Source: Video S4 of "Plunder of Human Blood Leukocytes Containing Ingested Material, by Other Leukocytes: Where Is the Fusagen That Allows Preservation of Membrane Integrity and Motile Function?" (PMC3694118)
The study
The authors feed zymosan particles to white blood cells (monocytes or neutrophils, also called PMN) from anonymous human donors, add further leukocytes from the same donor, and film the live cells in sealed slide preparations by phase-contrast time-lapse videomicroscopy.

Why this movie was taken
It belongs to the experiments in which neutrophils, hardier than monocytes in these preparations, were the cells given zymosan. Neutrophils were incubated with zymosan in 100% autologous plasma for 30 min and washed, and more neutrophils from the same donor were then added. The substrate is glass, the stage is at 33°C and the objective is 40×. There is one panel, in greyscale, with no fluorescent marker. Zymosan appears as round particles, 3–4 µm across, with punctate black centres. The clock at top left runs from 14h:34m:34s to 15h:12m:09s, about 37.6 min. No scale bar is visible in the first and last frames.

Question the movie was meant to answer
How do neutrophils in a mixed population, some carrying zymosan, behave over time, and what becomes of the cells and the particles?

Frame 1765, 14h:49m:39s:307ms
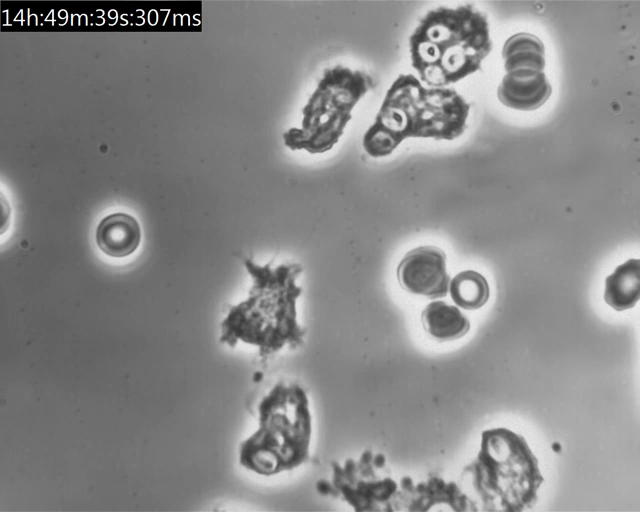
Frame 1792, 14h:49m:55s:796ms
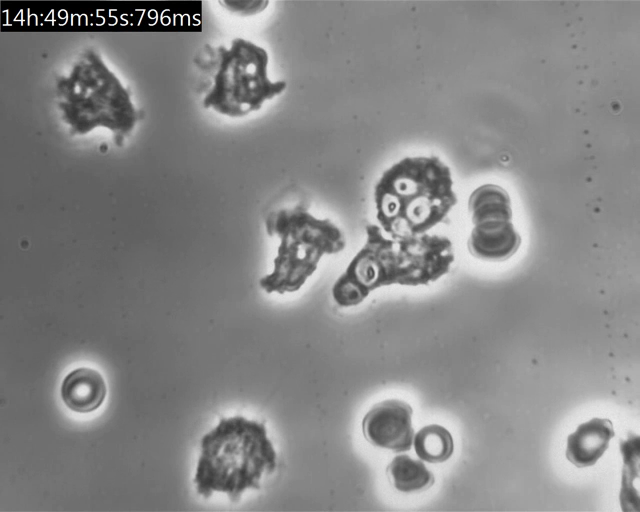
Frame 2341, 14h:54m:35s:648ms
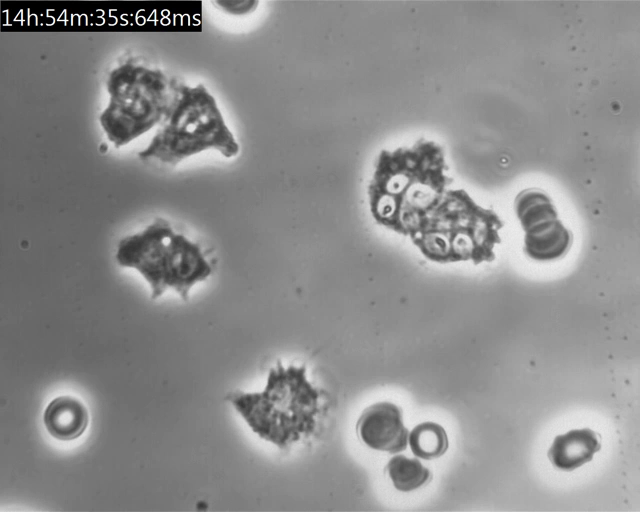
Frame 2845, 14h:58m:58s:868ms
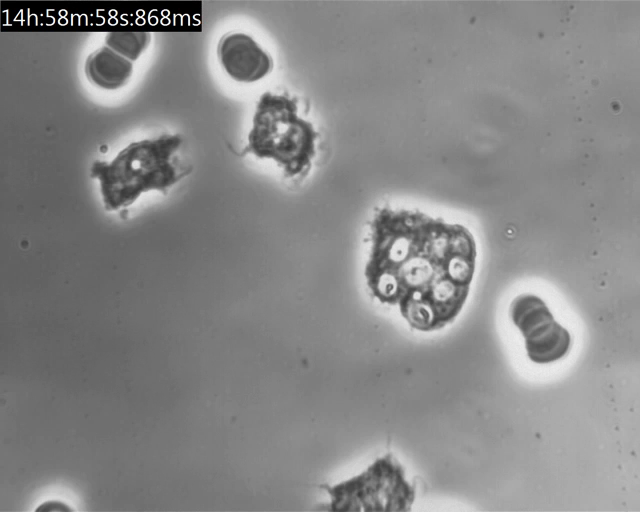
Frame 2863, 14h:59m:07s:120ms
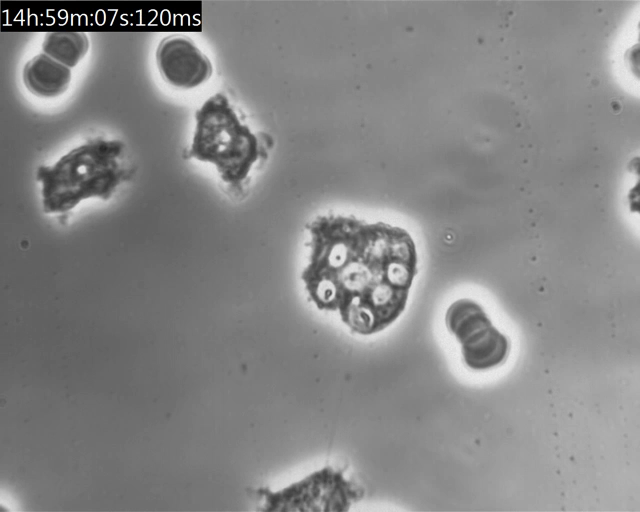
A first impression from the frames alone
One neutrophil strips a second host, acquiring cargo from two different living cells in sequence. Seen: after leaving with two particles, the recipient crawls to the four-particle cell. At 14:53:30 a cleft still shows four in the host. By 14:58:13 clefts leave three on each side, and by 15:03:55 there are two against at least four. Separation by 15:06:15 keeps that split. Other neutrophils touched the same hosts and left without obvious cargo. Inference: this cell may be primed or receptor-rich, or it may simply have stayed longer. It is a single cell, and the exact third handover is hidden by a blurred border.

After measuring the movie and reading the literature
One neutrophil takes particles from two living neutrophils
One human white blood cell takes two swallowed yeast particles from a living neighbour and then two more from a second, which is just what the source paper reports and illustrates in its Figure 4.

The cause is untested: this movie has one recipient cell, no naive cells matched for contact time and no receptor marker. What can be checked is the event, and it is real in 1 cell, with 2 of 2 hosts and 4 particles.

At the start N1 has no full-sized particle, N2 has two and N3 has four. N1 joins N2 at 14:35:19. The first particle is inside N1's lobe by 14:40:03, and the second by 14:45:03. N2 keeps crawling without visible full-sized cargo.

N1 then crawls to N3 with both particles visible. A companion touches it and the stage is moved, but all cells shift together and N1 can be followed by eye. My automatic tracker failed here; the authors' labels agree with the visual reading.

N1 touches N3 from 14:49:22 to about 15:06. A pale particle at the junction passes into N1 between about 14:55:17 and 14:56:22, which the first reader thought was hidden. A large central one follows between about 15:02:20 and 15:03:26. The cells separate with two particles in N3 and four in N1.

The paper reports all of this in its text and labels it in Figure 4. Nothing is left as a new finding; I add only handover and contact times.

Why N1 succeeded cannot be decided. Other neutrophils made four timed contacts with these hosts and gained nothing visible in 0 of 4. Those contacts lasted about 0.6 and 1.1 minutes on N2, and 0.4 and 2.8 minutes on N3, the last mostly with a gap showing. N1's contacts lasted about 10 and 17 minutes, so contact time and success are confounded. Against the contact-time account, long contact may be a consequence of transfer, and N1's first particle was already under the merged border 2.5 minutes after contact. Against priming, the second host yielded more slowly, at 5.9-7.0 minutes compared with at most 4.7. N1 also held a small ringed body from the outset, so it may not have been naive.

Transfer is visible in S3 and S5, but no second case of one cell robbing two hosts appeared in the 4 other movies, which I sampled sparsely. The nearest independent work shows living neutrophils passing conidia and zymosan to macrophages, including loaded ones. The membrane route is not resolved: Figure 6 offers transient fusion as a hypothesis, and phase contrast cannot test it.

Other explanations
1. N1 belongs to a pre-existing 'aggressor' or receptor-rich subset. For: 2 of 2 hosts against 0 of 4 contacts by others; the paper points to heterogeneity. Against: no marker, n = 1, unmatched contacts. About 35%.
2. N1 was primed by its first acquisition. For: a second success followed. Against: the second host took longer to yield (5.9-7.0 min against at most 4.7 min). About 7%.
3. Identity swap. For: stage jumps, a touching companion, failed automatic tracking. Against: continuous view with two ringed particles and the authors' labels. Under 3%.
4. Overlap mistaken for transfer. For: blurred borders during contact. Against: clean separation with 2 in N3 and 4 in N1 for about 6 min. Under 3%.
5. Membrane route: transient fusion of the two cells, as in Figure 6, or another route. For: indistinct border at 3017-3241. Against: phase contrast cannot show membranes. Untested, and compatible with the description.

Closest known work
PMC3694118 (opened): same movie, cells, counts and sequence. What is left over here is only bracketed handover times and bystander contact times, which are not a new finding.
PMC6746390 (opened, passages): conidia or zymosan shuttle from living neutrophils to living macrophages; recipients may be naive or already loaded, and two conidia can pass in series from one donor. It differs in that recipients are macrophages; its neutrophil-to-neutrophil cases are by drop-off and re-uptake.
PMC4786427 (title and abstract only, not opened): trogocytosis-associated bacterial spread to macrophages.
PMC1976318 and PMC9302974 (title and abstract only, not opened): Cryptococcus transfer between macrophages.

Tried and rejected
- Automated tracking of N1: bad seed and merged with the companion, so not used as evidence.
- No duplicates among the kept frames; the large jumps are whole-field stage moves.
- My earlier estimate of about 5.5-7 min to the first transfer on N2 was too long: it is at most 4.7 min. My earlier 3-4.5 min for the last visitor to N3 was also too long: about 2.8 min, mostly loose. The first correction weakens the contact-time argument.
- Companion as a matched naive control: rejected, since its contact was shorter, looser and came after N3 was already depleted.
- A second cell stripping two hosts in S1, S2, S3 or S5: none at sampled frames.

